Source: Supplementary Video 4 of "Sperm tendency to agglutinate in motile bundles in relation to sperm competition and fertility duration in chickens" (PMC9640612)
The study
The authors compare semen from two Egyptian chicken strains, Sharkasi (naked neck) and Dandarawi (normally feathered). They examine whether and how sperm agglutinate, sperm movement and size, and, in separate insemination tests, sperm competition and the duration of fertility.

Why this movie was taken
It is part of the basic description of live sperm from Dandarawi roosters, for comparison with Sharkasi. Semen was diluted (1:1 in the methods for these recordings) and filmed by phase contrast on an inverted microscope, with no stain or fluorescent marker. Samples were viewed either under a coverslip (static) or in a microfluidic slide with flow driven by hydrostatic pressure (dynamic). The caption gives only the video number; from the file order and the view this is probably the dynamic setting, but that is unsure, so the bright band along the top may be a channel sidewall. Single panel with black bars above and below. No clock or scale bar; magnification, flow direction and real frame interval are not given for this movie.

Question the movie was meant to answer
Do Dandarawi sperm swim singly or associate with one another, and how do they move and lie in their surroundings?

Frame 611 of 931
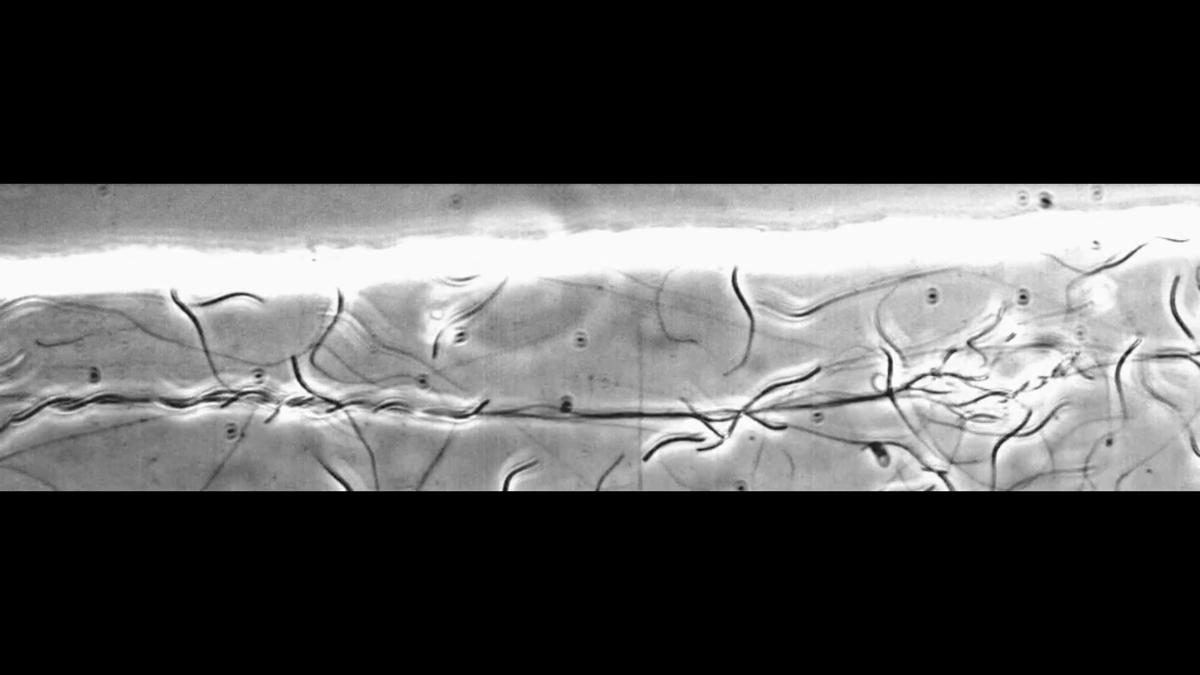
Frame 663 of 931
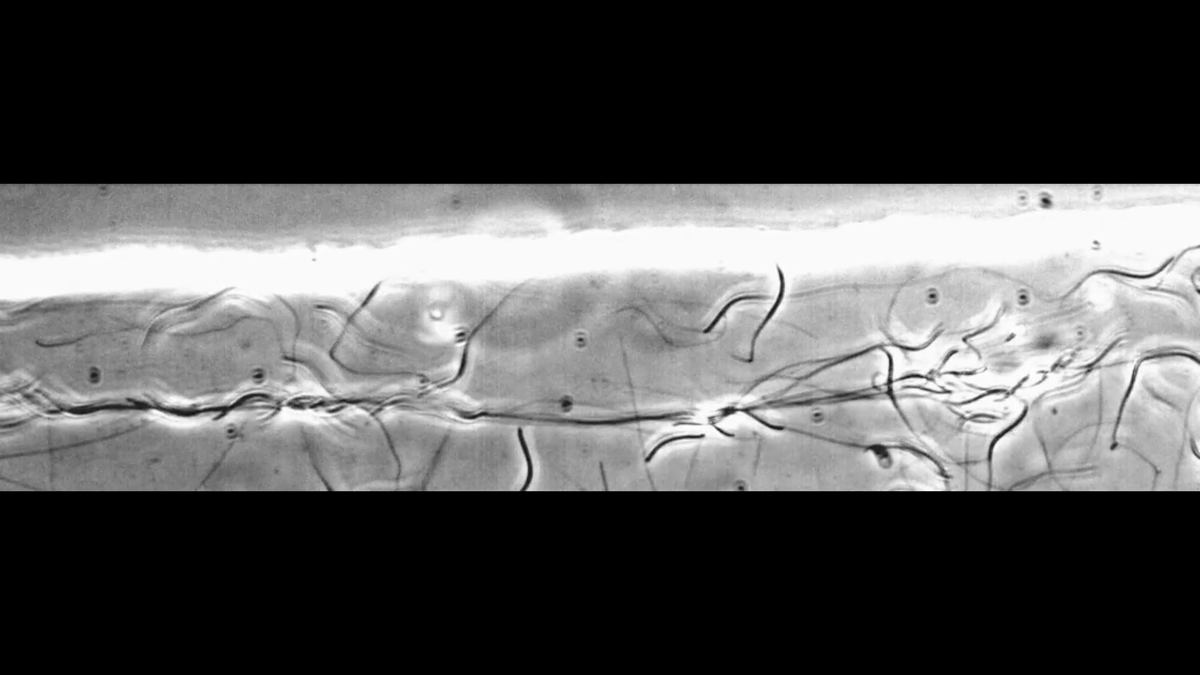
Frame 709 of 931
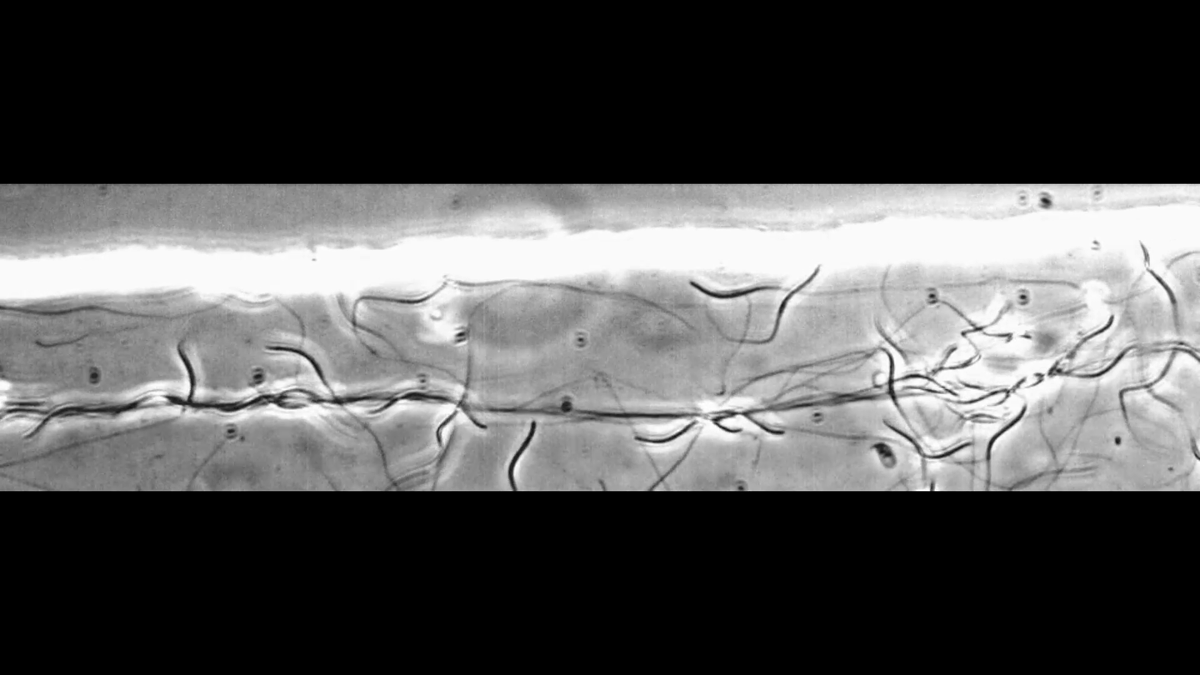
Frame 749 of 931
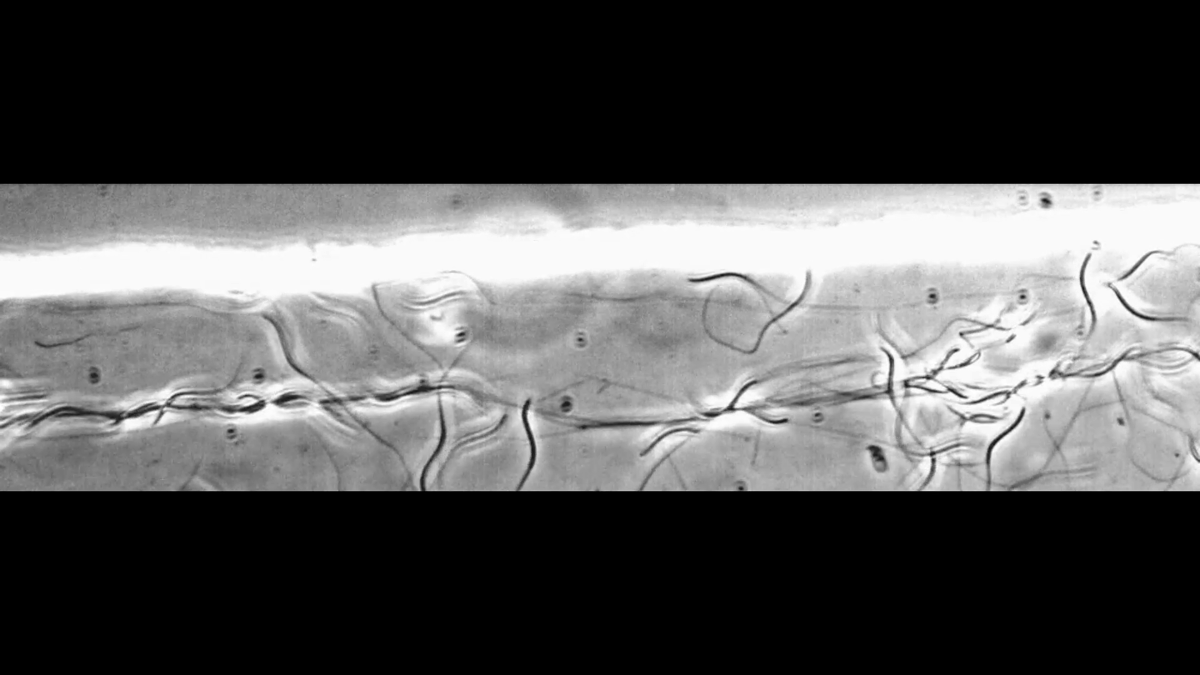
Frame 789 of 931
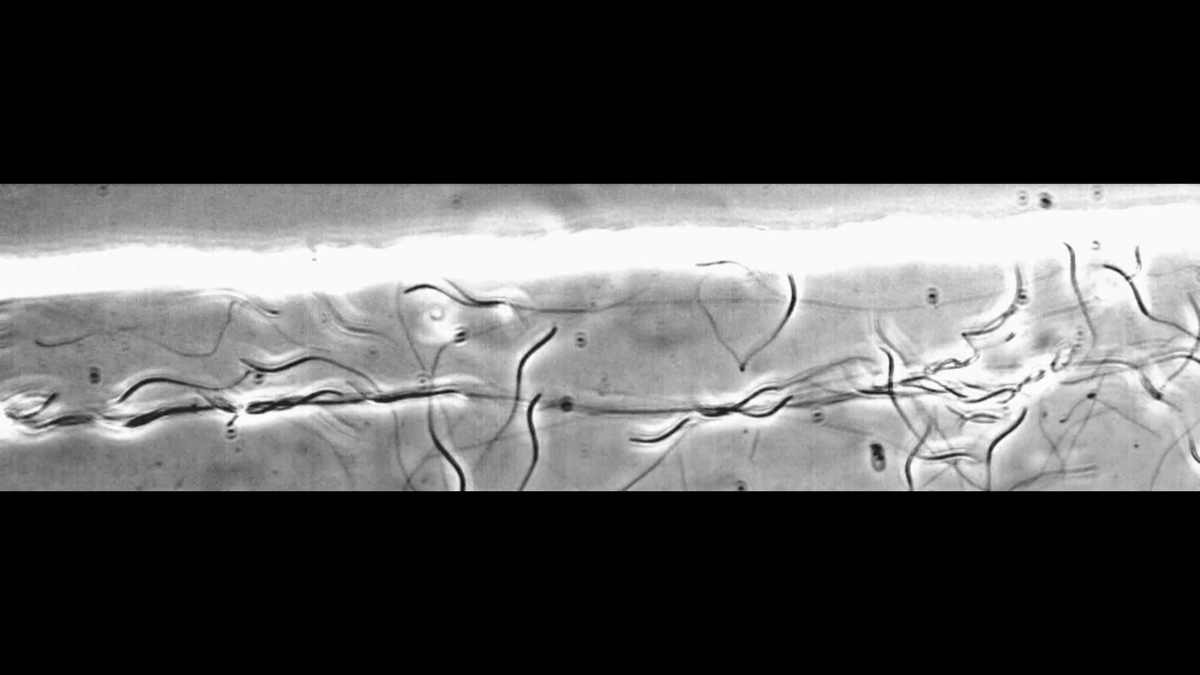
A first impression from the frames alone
An entering sperm hooks its front through and round the strands before lying along them, then unwinds. Seen: the dark front meets the core (691-709) with its tip just beyond it. By 718 it shows a tight hook at the core. At 745-749 the cell runs along one side of the core, crosses it and its tip emerges on the other side. By 771 the front is open again on the wall side. Inference: an over-and-under path would hold a cell mechanically, without glue, and would come undone when bending reverses. The notes call this recruitment and release but not wrapping. It matters because wrapped tails are reported for Sharkasi bundles; here the front may be what hooks.

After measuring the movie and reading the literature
The sperm "hook" looks like its swimming wave
One rooster sperm that meets a bundle bends sharply, crosses it, lies along it and comes back, but its bends recur, run rearward and begin before contact, as they do in the three other sperm traced in this movie, so gripping or wrapping is not shown, although its sharpest bends were at the bundle.

Two limits come first. Phase contrast cannot say which strand lies on top, so threading can be neither proved nor excluded, and the front merges with the core at 753-765. One measurement also goes against an entirely ordinary reading: the two sharpest reliable tip-born bends (75 and 79 degrees) were made by this sperm with the bend at the cable.

The first reader saw a sperm arrive nearly at right angles, hook round the strands, lie along them and come free. Much of the picture is real, for one event. Stepping through every available frame, one cell can be followed from the wall side to the core, past it, along it and, with identity less sure at 753-765, back to the wall side by 767-771. Its tail runs to the wall side, so it is an entrant. Still debris and no repeated frames exclude drift and splicing.

The hook behaves as a swimming wave. Bends are born near the tip at 701, 717 and 733; the first starts before the front crosses the core. Each runs rearward, at about 7 pixels per frame in the first cycle, and its apex moves away from the cable, whereas a front hooked on strands should keep its bend there. Two sperm with free heads make recurrent, rearward-running tip bends, mostly at 5-8 pixels per frame and every 8-22 frames. A second crossing sperm bends before, at and beyond the core, every 12-16 frames, and swims on. So 4 of 4 traced cells share the wave. The free-headed cells, however, reach only 42 degrees; the second crossing cell reached 46 at the core and 54 beyond it. Contact or viewing angle may therefore have sharpened the target's bend, in this one cell.

A turn round the cable needs at least two crossings, alternately over and under. Only one was resolved in any frame. A cell followed by eye as the same one later crosses again, which speaks against firm holding.

The paper uses this movie only to show thinner Dandarawi bundles; its Discussion says bundles form by wrapping and then sticking. The group's Sharkasi study describes wrapped tails with free heads that drag the bundle, so a beating free front beside a thread is expected. None of the four other movies opened gave a traceable case.

Seen: entry, crossing, lying along, return and travelling bends. Inferred: that the ordinary beat suffices (about 78%). Untested: why the bend is sharper at the cable. Mechanical holding is not supported.

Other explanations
(A) The front threads over and under strands and is held mechanically (the reader's reading). For: sharpest bends at the core in 2 of the target's 3 cycles; it lies along the core and returns; tight curl at 755-757. Against: bends run away from the strands; no double crossing resolved; 0 of 2 crossing cells shown held by a hook. About 8%.
(B) Ordinary wave sharpened by pushing on the strands or brief sticking, without threading. For: the sharpness difference; the paper's agglutinating substance. Against: B, also crossing, reaches only 46 deg at the core; the target front keeps beating and sliding. About 12%.
(C) Splice of two cells or a resident's tip. Against: continuous 2-frame stepping 683-751. About 2% for that part; perhaps 10% that identity is lost at 753-765, which would remove the 'unwinding' but not change the bends.

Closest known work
PMC9338266 (opened, long passages read; not read in full) is nearest: Sharkasi sperm swim in synchrony, their tails wrap around one another while heads stay free and drag the bundle; threads catch single sperm. Same: free beating fronts and sperm joining threads. Differs: other strain, wrapping assigned to tails, no single front found described through crossing and return. Left as new: only a one-cell description in Dandarawi, of a kind already expected.
PMC9640612 (source, passages read): repeats the wrapping statement.
PMC5680276 (search abstract only, a check, not opened): sperm are propelled by bending waves travelling along the flagellum.
PMC1764683 (search abstract only, a check, not opened): wood-mouse sperm group by a fixed apical head hook, unlike this transient bend.

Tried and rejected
First took the sperm at x about 450 for the one meant; it is a second crossing cell, kept as a comparison and traced. Traces at 719 and 737 (target), 711-717 (B) and 711-715 (A) left the cell or its tip and were dropped. Debris matching in a check was off-centre and redone; the far-side particle matched poorly at 771 (0.63), when strands lay beside it. Sharkasi movie 2 was stepped through without a traceable cell. The idea that sharpness is the same with and without contact was not upheld. Searches gave no closer paper.

